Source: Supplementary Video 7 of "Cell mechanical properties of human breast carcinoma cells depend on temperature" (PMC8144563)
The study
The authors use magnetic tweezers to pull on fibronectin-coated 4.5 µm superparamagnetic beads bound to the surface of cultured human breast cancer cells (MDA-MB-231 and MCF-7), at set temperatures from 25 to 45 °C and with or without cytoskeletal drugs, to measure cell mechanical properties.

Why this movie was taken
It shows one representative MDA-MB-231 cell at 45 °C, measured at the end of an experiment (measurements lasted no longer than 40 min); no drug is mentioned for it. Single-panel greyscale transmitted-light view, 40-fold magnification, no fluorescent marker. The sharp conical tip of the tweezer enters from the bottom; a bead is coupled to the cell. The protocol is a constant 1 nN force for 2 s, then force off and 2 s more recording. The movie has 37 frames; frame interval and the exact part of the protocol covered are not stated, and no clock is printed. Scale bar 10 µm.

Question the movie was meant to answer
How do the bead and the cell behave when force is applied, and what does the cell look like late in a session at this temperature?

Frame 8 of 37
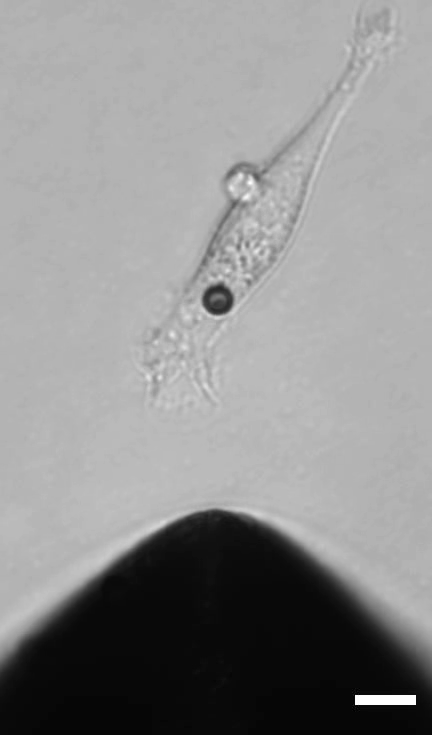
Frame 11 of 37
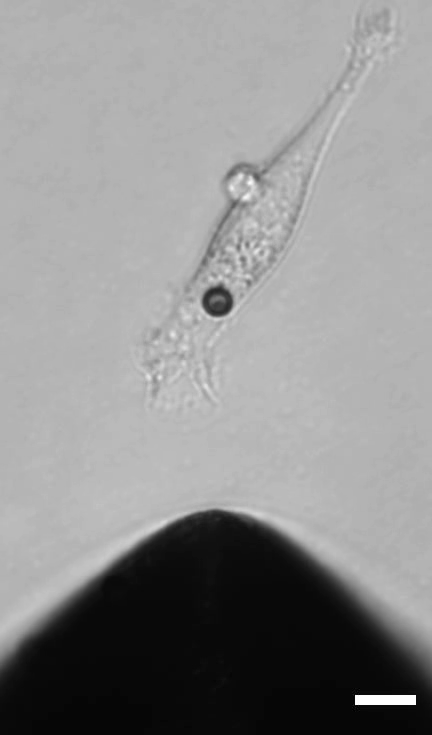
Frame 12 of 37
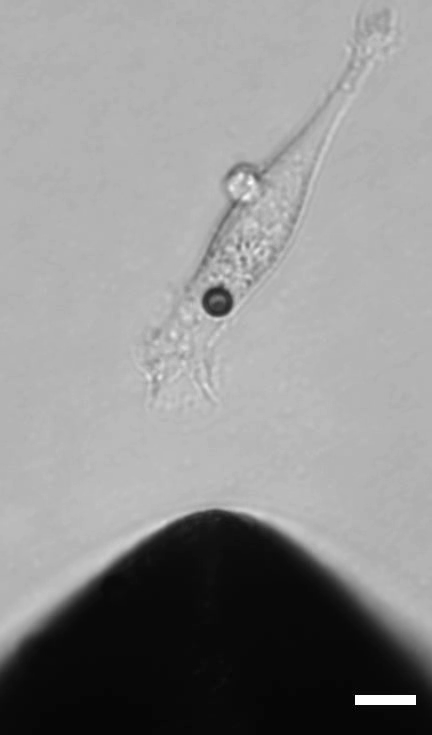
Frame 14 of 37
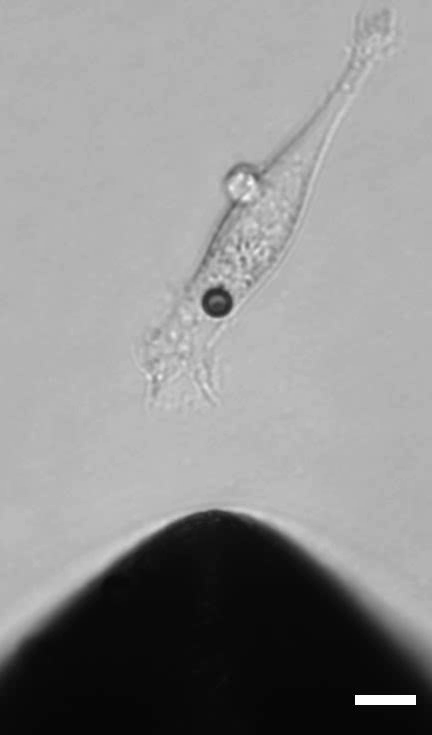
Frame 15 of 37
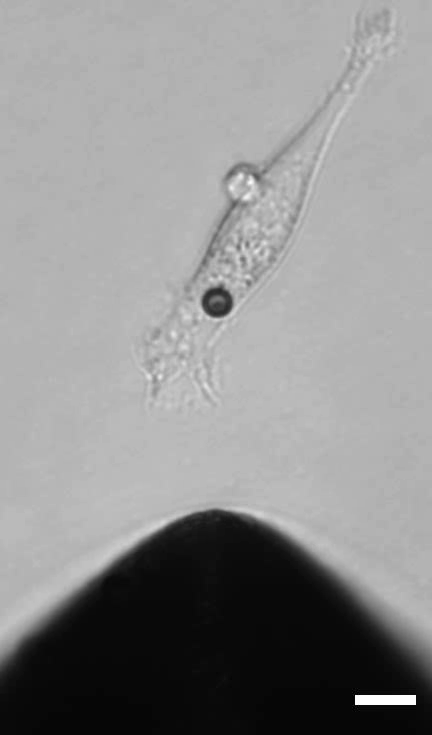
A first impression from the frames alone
The cell recovers less than its own creep would predict, which suggests plastic strain or slip. Seen: the bead's site gives about 0.3 µm at frame 8 and reaches about 0.9 µm by frames 20-22. It springs back only about 0.15 µm at frame 23, and about 0.45 µm remains at the end. Calculation: the creep roughly follows a power law with exponent about 0.3. In a linear material, superposition would then leave about a quarter of the peak after an equal rest, with a first recoil close in size to the first give. The cell keeps about half, and its first recoil is about half its first give. Established: incomplete recovery occurs in pulled cells, including this line at 37 °C. Inference: part of the creep is probably lasting, from crosslink or integrin-bond rearrangement, bead slip or rolling. Leftover magnetisation of the tip, or force onset and release falling between frames, could also shrink the recoil. The movie does not show whether 45 °C enlarges the lasting part.

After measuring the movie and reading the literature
Pulled cells do not fully spring back
In this one cancer cell at 45 °C a bead pulled for two seconds keeps about half of its one-micrometre shift after an equal rest, more than a simple linear material would keep, but cooler cells do the same and partial recovery of these cells was already published.

Neither permanence nor mechanism can be settled here: there is no logged current, residual-field control, long rest, repeated pull or cytoskeletal marker.

The bead does fail to return. In this single MDA-MB-231 cell at 45 °C it moves 0.35 µm in the first loaded frame, reaches 0.97, recoils 0.20 in the first free frame and ends at 0.50 µm. Removing slow drift seen in the nucleus leaves 0.44 of 0.91 µm, or 48%. It is still returning slowly when recording stops.

The reader's arithmetic needs two repairs. The exponent is 0.36-0.38, so a linear material would keep about 30%, not a quarter. The small first recoil is largely a sampling effect. Yet no allowed timing restores linear recovery: recoil is at most 0.83-0.86 of the prediction, whereas synthetic linear curves return 1.00 +- 0.03. The fitted lasting part is 23-27%.

Recovery below linear appears in 5 of 6 cells. The exception is the other MDA-MB-231 cell at 45 °C, which is compatible with linear recovery. Both 25 °C cells show it, so it is not a heat effect.

The cause is less certain. I compared a lasting part, a residual force and steady drift. The lasting part wins in 3 of 6 cells, including this one, where it beats residual force by only 6-7 BIC units; one cell is a tie, one favours drift, and one has no excess. I therefore put lasting bond rearrangement at about 50% for this cell, residual tip pull at 20%, and sliding or out-of-plane rolling at 15%. In-plane rolling is unsupported, since the bead's pattern and rim mark keep their orientation.

The source paper already plots the partial return: Fig. 2a shows 41-43% remaining at every temperature, and this cell is close to its 45 °C mean. It did not fit relaxation, and neither the other figures nor the text discuss the residue. The same group's 2020 paper, with the same lines, beads and pulse, states that cells recover only partially and suggests plastic deformation with bond rupture. A power law with a plastic term is published for bead-deformed cells.

The finding is real but known. The only remaining question is whether the unrecovered fraction stays constant while cells soften threefold with heat. That rests on eye-read means, and the four MDA-MB-231 movies overlap too much to decide.

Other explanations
(1) Residual tip pull of 0.15-0.18 of the applied 1 nN: about 20%. For: fits nearly as well here and equally well in Video 3 (+1.9 corrected, -1.4 raw versus plastic). Against: worse by 6-7 here, 12-19 in Video 1, 14-36 in Video 8; required force varies 0.01-0.23 between movies, although tip distance and coil history also vary. No control.
(2) Bead sliding or rolling: about 15%. In-plane rolling not seen: interior pattern unchanged, rim mark stays at 75-78 degrees. Out-of-plane rolling and sliding untested; granules 1-4 µm behind moved about 0.4 px after drift correction against about 5.5 px for the bead, fitting soft local strain or slip.
(3) Stage drift or active forward creep: about 10%. Improves on linear by 16 / 8 here but is beaten by the lasting part; it is the best model in Video 6. Cell-referenced correction moves 0.52 only to 0.48.
(4) Force timing alone: rejected.
(5) Non-linear response without lasting change: about 5%, untestable with one force.

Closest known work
PMC7417586 (opened at passages), nearest: same laboratory, lines, 4.5 µm beads, 1 nN, 2 s on/2 s off. States 'After the application of a single force pulse, cells recovered only partially', gives the superposition formula, and suggests permanent plastic deformation with bond rupture. Differs: no 25-45 °C series in the passages read; the superposition recovery fits there are for collagen gels.
PMC8061695 (opened at passages): review giving the power law with viscoelastic and plastic compliances for a magnetic-bead-pulled fibroblast; I used it. PMC11935143 (opened at passages): bead-pushed adherent cells need the same plastic term, sometimes negative. Bonakdar 2016, Nat. Mater.: not opened, seen only as a reference. PMC3982451: not opened, only the search extract seen.
Left as new: only a superposition check on six cells at 25 and 45 °C, which shows no clear temperature effect.

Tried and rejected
Force timing as full cause. Drift as full cause in this movie. Compression or repeated frames. In-plane bead rotation or refocus. A 45 °C-specific effect: both 25 °C MDA-MB-231 cells show it, one of two at 45 °C does not. Literature searches on remanence and heat-dependent cell plasticity found nothing closer. Results against my reading: Video 5 linear; Video 6 best fitted by drift; Video 3 undecided; tip-referenced correction changes Video 6 from 0.09 to 0.26 and Video 8 from 0.09 to 0.05, so MCF-7 values are not reliable.

